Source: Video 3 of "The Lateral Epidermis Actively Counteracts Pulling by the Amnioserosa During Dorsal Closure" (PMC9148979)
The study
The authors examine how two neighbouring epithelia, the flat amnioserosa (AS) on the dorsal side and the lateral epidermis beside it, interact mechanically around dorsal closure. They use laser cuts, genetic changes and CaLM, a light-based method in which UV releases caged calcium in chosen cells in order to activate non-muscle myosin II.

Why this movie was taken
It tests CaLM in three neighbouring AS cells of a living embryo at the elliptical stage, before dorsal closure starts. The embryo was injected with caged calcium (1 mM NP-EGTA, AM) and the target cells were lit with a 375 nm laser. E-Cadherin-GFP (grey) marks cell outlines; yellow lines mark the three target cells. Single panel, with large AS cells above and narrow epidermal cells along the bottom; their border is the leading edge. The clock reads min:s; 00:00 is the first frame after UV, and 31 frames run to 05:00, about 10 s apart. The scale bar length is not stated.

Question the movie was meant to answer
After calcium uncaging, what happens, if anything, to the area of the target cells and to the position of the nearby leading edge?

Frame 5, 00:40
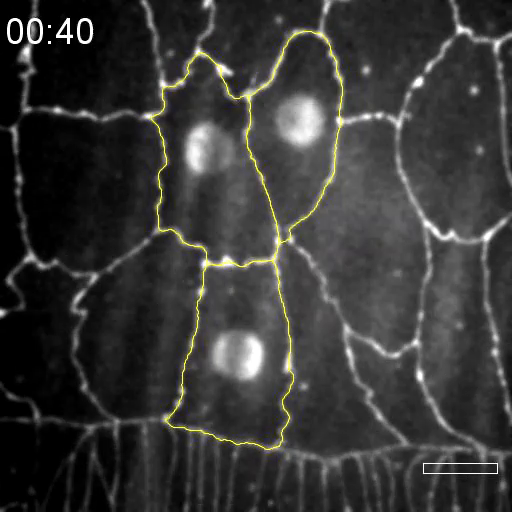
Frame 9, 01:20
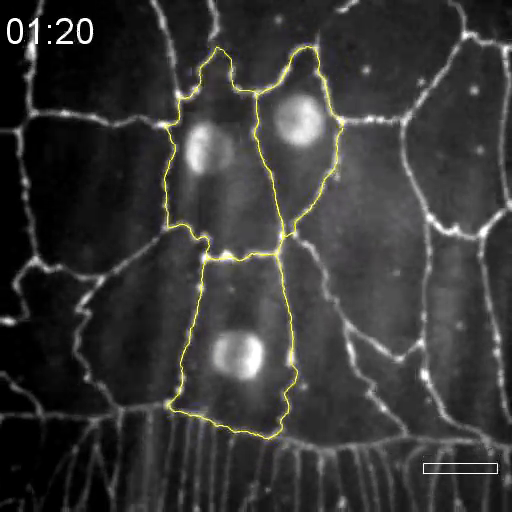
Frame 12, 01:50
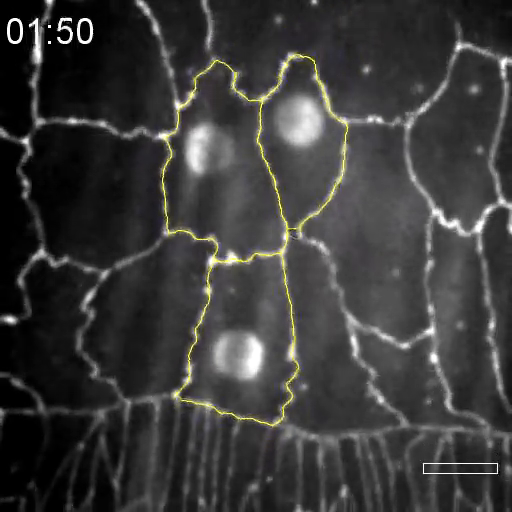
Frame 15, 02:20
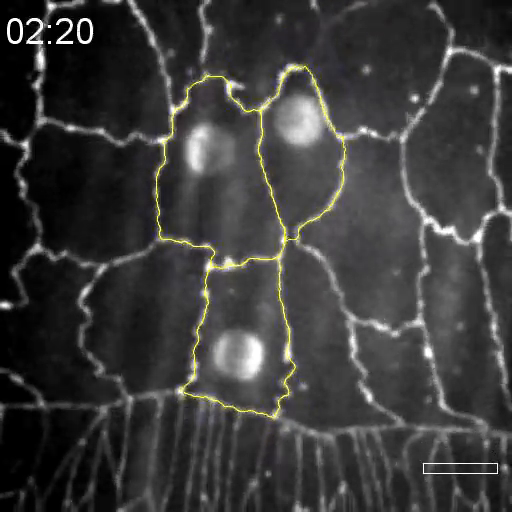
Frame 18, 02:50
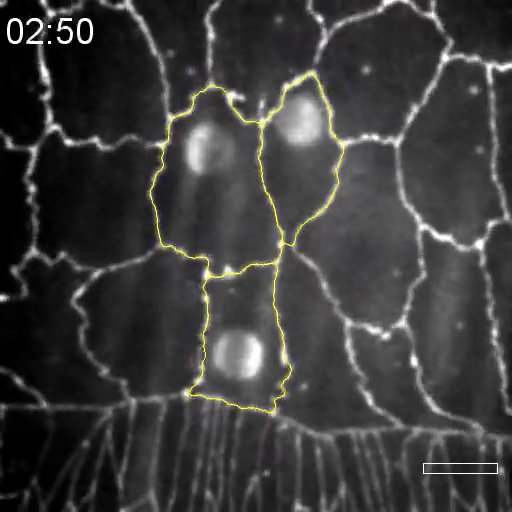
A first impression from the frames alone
Untreated cells at the epidermal border shrink alongside the treated one, and the far side of one crumples instead of straightening. Seen: both cells lose roughly 30-40% of their outlined area by 05:00, starting before the third target, whereas the untreated cells beside the dorsal pair end near their starting areas. The far junction of one flanking cell moves toward the targets and becomes more jagged late (frames 25-31). Inference: a cell merely stretched by a narrowing neighbour should widen and its junctions should straighten. Shrinkage with slack junctions fits contraction of its own, or in-plane compression. The whole amnioserosa row touching the epidermis may contract together, triggered by stretch, by a signal, or by a peripheral-cell programme independent of UV. If so, part of the edge movement is not made by the treated cells.

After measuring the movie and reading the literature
Untreated border cells shrink beside UV-triggered cells
In one fly embryo, after three cells of the dorsal sheet were made to contract with UV-released calcium, both untreated cells flanking the edge target (2 of 2) shrank by about 30-40% and stayed small, but whether they contracted themselves, and whether the UV treatment caused it, is untested.

What is missing comes first: this is one embryo, without pre-UV frames, a UV-only control, or any myosin or calcium signal in the neighbours. Cause and mechanism are therefore untested.

The shrinkage itself is real. Both untreated cells flanking the edge target (2 of 2) lose area, 29% on the left and 39% on the right; hand outlines give 26% and 37%. They fall below 95% at 00:30-00:40, while the upper two targets contract and the edge target still keeps its area (1.01 at 01:10). The two lateral neighbours of the dorsal pair do not show a net loss (1.18 and 0.98).

Two parts of the claim fail. Only 2 of 4 untreated border cells end smaller: the next cell to the right dips to 0.82 by 01:10 and ends at 0.97, and the next to the left expands. And the far junction becomes more tortuous early, not late (1.15 to 1.22, then flat), in 1 of 2 flanks; a junction between other untreated cells also roughens for a while.

Do the flanks contract by themselves? The evidence is mixed. For it: they shrink before the edge target does and exchange almost no area with it until frame 13, so that cell's narrowing cannot explain the start. Against it: in the first 50 s they narrow at constant height, which a passively pulled cell might do. The leading edge rises ahead of the edge target under the left flank only, peaking at that target's own corner; under the right flank it does not lead. By the end the edge rises most over the edge target (54 px against 36-37). That target was treated too and might pull before it shrinks.

Was it triggered? Spontaneous changes are large: another cell in the field drops 26% in 80 s, and 4 of 18 five-minute intervals in untreated Video 2 reach 0.77, though none reaches 0.71 (coarse outlines). The missing recovery in the flanks is the main feature beyond an ordinary pulse. In the paper's single-cell uncaging stills 0 of 6 cells at or near the border shrink comparably, but that target does not touch the edge. Calcium leakage is unlikely from earlier work, and stretched amnioserosa cells have been reported to enlarge and stop pulsing, which speaks against recruitment by stretch alone.

Figures 2, 3 and S1 never plot neighbour area. What is left as new is a description of two neighbours, and a reason to measure flanks, myosin and a pre-UV baseline in the other embryos.

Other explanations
Probabilities here and above divide the MAIN cause; own contraction (45%) is split into spontaneous 30% and induced 15%.
(1) Spontaneous, possibly in-phase pulsing (30%). For: UR drops 26% in 80 s, R2 20% in 60 s; in-phase ribbons of amnioserosa cells are known. Against: L and R do not recover in 5 min; loss exceeds 18 of 18 Video 2 intervals.
(2) Contraction induced in L and R by the pull (15%). For: onset at 00:30-00:40, after T1 and T2 began. Against: only 2 of 4 border cells; 0 of 6 in the single-cell stills; R2 dips without touching a target; earlier literature finds stretched amnioserosa cells enlarge and stop pulsing.
(3) Passive deformation by T1/T2 pull and the rising edge (35%). For: T1/T2 contract first; early narrowing at constant height; the edge rises across the view, and under R no more than under FL at frame 7; R loses most to the rising edge. Against: area loss rather than lengthening; R2 re-expands.
(4) T3 alone (8%). Against: flanks start while T3 keeps its area. For the late phase: L gains 3376 px from T3 while losing 3322 to FL in frames 13-31, and the edge rises most over T3.
(5) Calcium or UV spreading into L and R (4%). Against: calcium rise reported only in the target cell; UV marks visible only in the three targets.
(6) Peripheral-row programme (4%). Against: 2 of 4 border cells do not end smaller.
(7) Segmentation, drift or tilt (4%). Against: hand outlines agree; local tilt not excluded.

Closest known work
Nearest: PMC6893293 (passages opened), the same calcium method in amnioserosa. Calcium rise restricted to the target; controls were deliberately not next neighbours, and amnioserosa cells contract naturally over time. Left as new: the area record of direct, untreated neighbours at the epidermal border, in 2 cells of one embryo.
PMC4656187 (passages opened): amnioserosa area fluctuations driven by medial myosin, period 1.5-6 min, in-phase ribbons; a cell's area change depends mostly on its own myosin. Offers an ordinary explanation; no induced contraction.
PMC6291457 (passages opened): stretched amnioserosa cells enlarge and stop pulsing; on release they pulse synchronously; ruffled junctions have lower tension and go with pulsing. Whole-tissue stretch, not local uncaging. Cites Hara et al. 2016 on non-autonomous contractility in cell oscillation, which I know only from that reference list.
PMC3997421 and PMC3174941: search results only, not opened.

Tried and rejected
Automatic segmentation of Video 2 leaked through broken outlines and was replaced by coarse hand outlines. Video 1 has 5-min intervals, too sparse for pulses. Video 4 treats epidermis, not amnioserosa. Rejected: whole-row contraction (2 of 4 border cells do not end smaller) and late crumpling (the tortuosity rise is before 01:30, and lasting in 1 of 2 far junctions). Withdrawn on re-checking: that the edge leads under both flanks (1 of 2 by cell mean), and that the early loss is in both axes (it is narrowing only). UL and cells at the upper or right border touch the image edge, clock or scale bar and are used for direction only.

